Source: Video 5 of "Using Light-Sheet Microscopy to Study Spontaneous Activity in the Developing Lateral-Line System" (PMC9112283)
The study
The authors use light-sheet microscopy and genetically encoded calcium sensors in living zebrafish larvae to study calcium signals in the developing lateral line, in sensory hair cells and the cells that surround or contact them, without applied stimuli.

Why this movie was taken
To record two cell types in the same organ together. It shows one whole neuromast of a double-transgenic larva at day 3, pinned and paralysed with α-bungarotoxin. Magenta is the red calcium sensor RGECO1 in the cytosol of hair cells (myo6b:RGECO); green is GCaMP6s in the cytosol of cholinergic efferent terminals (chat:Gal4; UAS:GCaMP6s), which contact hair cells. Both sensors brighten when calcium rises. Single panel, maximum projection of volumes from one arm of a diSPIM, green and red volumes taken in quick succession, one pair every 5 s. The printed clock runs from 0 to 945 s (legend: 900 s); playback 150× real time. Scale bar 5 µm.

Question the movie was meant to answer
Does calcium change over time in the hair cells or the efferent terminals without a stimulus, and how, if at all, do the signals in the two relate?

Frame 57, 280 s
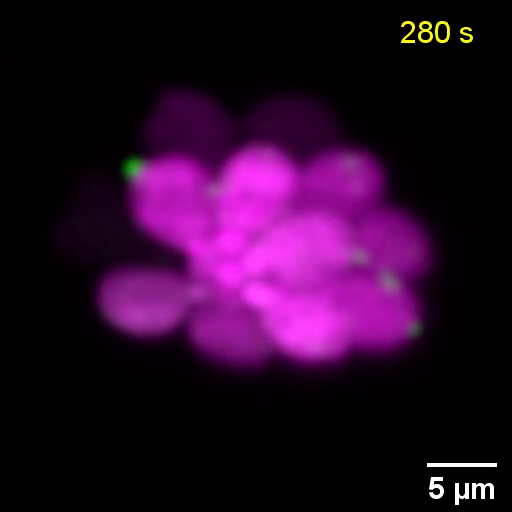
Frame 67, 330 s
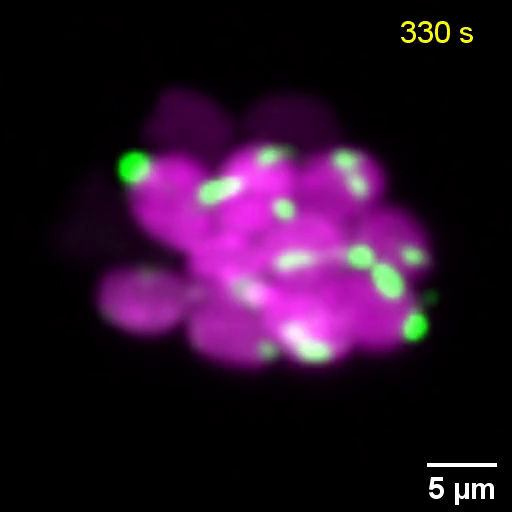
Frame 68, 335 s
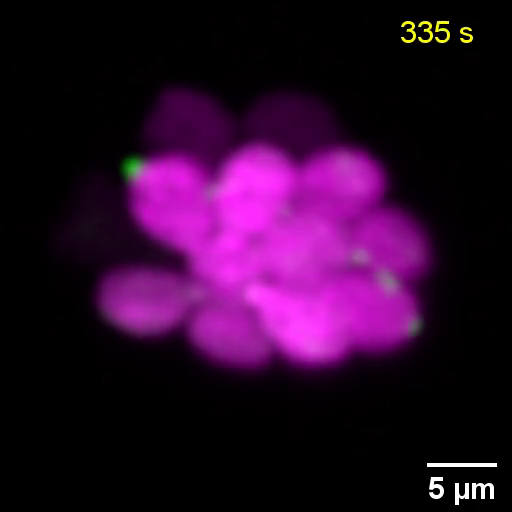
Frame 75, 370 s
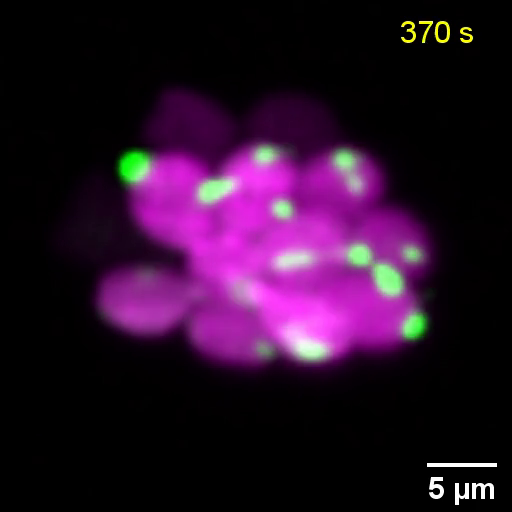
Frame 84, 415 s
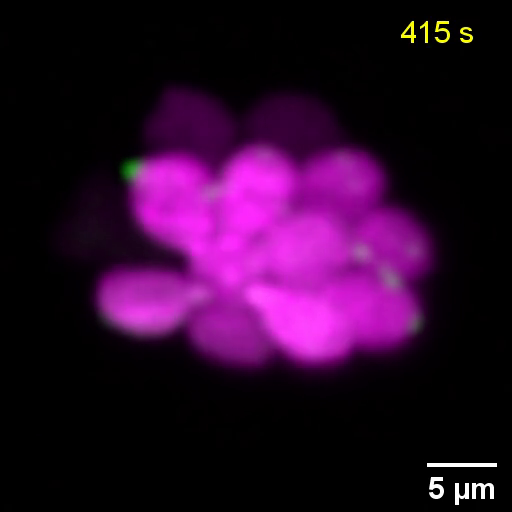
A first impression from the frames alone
Boutons change their relative GCaMP6s response across bursts, with the central bouton overtaking the right-hand chain. Seen: in the moderate bursts at 185 and 270 s the central bouton is only a dull patch while the right-hand chain is bright. In the bursts at 835, 865 and 890 s the central bouton is among the brightest, and at 835 and 890 s the chain looks relatively weaker. Inference: a shared spike train of varying strength should scale all boutons together and preserve their order. A reversal implies that single boutons change calcium entry, clearance or sensor level within minutes, or that more than one axon with differing drive supplies the organ. This qualifies the notes' reading of one graded, uniform arbor. Slow tilt or a focus change in the projection, and addition of bright RGECO beneath the central bouton, are the main alternatives.

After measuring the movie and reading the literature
Bouton brightness balance shifts; cause not settled
The relative flash brightness of nerve endings on one fish sense organ changes over 15 minutes, but this projected, partly clipped movie cannot tell slow tissue movement, the somewhat likelier cause, from a real change of calcium in single endings.

The tests that would settle the cause, raw volumes with bouton depth and a calcium-insensitive marker, cannot be run on this projection. The tests that could be run leave it open.

Seen: the balance among efferent boutons changes. In 6 of 6 weak bursts at 145-310 s the central bouton's dF was 0.39-0.54 of the chain mean; in 7 of 7 at 605-925 s it was 0.64-1.13. It overtakes the first chain bouton (88 vs 160 at 185 s, 168 vs 126 at 835 s) and comes close to the other two. Clipping works against this pair's change, so cannot create it. The first reader missed that the central bouton already matched the chain at 10 s (0.99), then sank and recovered, and that lower-left, bottom, mid and upper-right boutons lose 40-74%. This is one neuromast; no other movie shows efferents.

Untested: the cause. Slow movement or altered sampling in the projection remains the best guess, at about 50%. For it, the resting central-to-first-chain ratio goes 1.85, 0.79, 1.84 as the burst ratio does (rho 0.68); the first chain bouton dims equally at rest and in bursts (0.73 each); and red hair cells shift unequally, by up to 6 px.

Against it, rest and burst change in the same direction in only 7 of 12 boutons. Allowing for slow trends by circular shifts, neither rest (p 0.275) nor red shape (p 0.125) is significant, and first differences are uncorrelated. Red shape does not return when the ratio does. The central bouton's burst rises 1.73-fold against 1.31 at rest, so its dF/F0 grows from 1.40 to 1.84; hair-cell bleed in F0 makes that hard to read. Rest plus burst size explain 48% of variance, bouton widths show no blur trend, and the authors corrected drift.

A real change of calcium in single boutons is therefore kept at about 17%, a change of indicator or bouton shape at 20%. A second axon (8%) is anatomically possible (PMC8255702), but the reported synchrony (R = 0.92) does not call for it.

In the source, Figure 3A2' plots the central terminal (trace 6) with larger late peaks, undescribed. Supplementary Figures 6 and 7 do not analyse changing shares. The nearest other work, PMC6947483, shows co-activation and scaling with spikes. What is left as new is only the measured down-then-up share of one bouton, with its cause undecided. "Artefact" is the likeliest single class, not a proven one.

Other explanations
Local change of indicator amount or bouton shape, or sliding of the varicosity: about 20%. For: C rest above its surround rises 8.7 -> 23.4 and ch1 falls 39.3 -> 22.3. Against: no structural marker; cells also shift.
True bouton-specific change of calcium entry or clearance: about 17%. For: 5 of 12 boutons change opposite to rest; mid falls to 0.52 and lower-left to 0.27 while rest is 1.08 and 1.04; C dF/F0 rises. Against: lower-left, mid and C rest are mostly hair-cell bleed, so rest is a poor control there; ch1 scales with rest.
Two or more axons with different drive: about 8%. For: multiple inhibitory efferents per neuromast are known (PMC8255702). Against: slow drift of share, and the paper's high synchrony (R = 0.92); EM and review passages give one efferent contacting all hair cells.
Clipping or red overlay as the whole cause: about 5%. Against: green alone shows it, and clipping works against the C/ch1 change.

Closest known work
Nearest: PMC9112283 (source, opened), same movie; terminal traces plotted, synchrony reported, changing shares not discussed. Left as new: only the measured down-then-up C/chain share in this one neuromast.
PMC6947483 (opened in part): efferent synapses of a neuromast co-activate with fictive swimming and calcium scales with spike number; change of share over minutes not seen in the parts read.
PMC8255702 (opened, passages): several inhibitory efferents per neuromast; anatomy only.
PMC5997450 (opened, passages): EM, one efferent terminal contacting every hair cell in the majority of neuromasts.
PMC8545859 (opened, passages): review citing synchronous activation.
PMC10616905 (opened, passages): fly sibling boutons of one axon change calcium differently after learning; different system and induced.
PMC7318612, PMC9518861 (not opened; search openings): movement artefacts in synaptic and two-channel imaging.

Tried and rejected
Drift proven by rest-burst covariation: rejected, 7 of 12 boutons and circular-shift p 0.275. Red shape as a driver: PC1 p 0.125; PCs 2-4 p 0.15-0.775. Blur: half-max width without a consistent trend, so the visible bottom glow is only an impression. Per-bouton share against rest: significant positive in 5 of 12 (T, TR, C, R, bottom), negative in TL, none clear in 6. Strong bursts: not usable for ranking (clipping). A fast rest shift occurs near frames 109-118 (C about 53 to 69, ch1 about 57 to 40), not tied to a proven movement. A check ended in an error; rerun in a check.

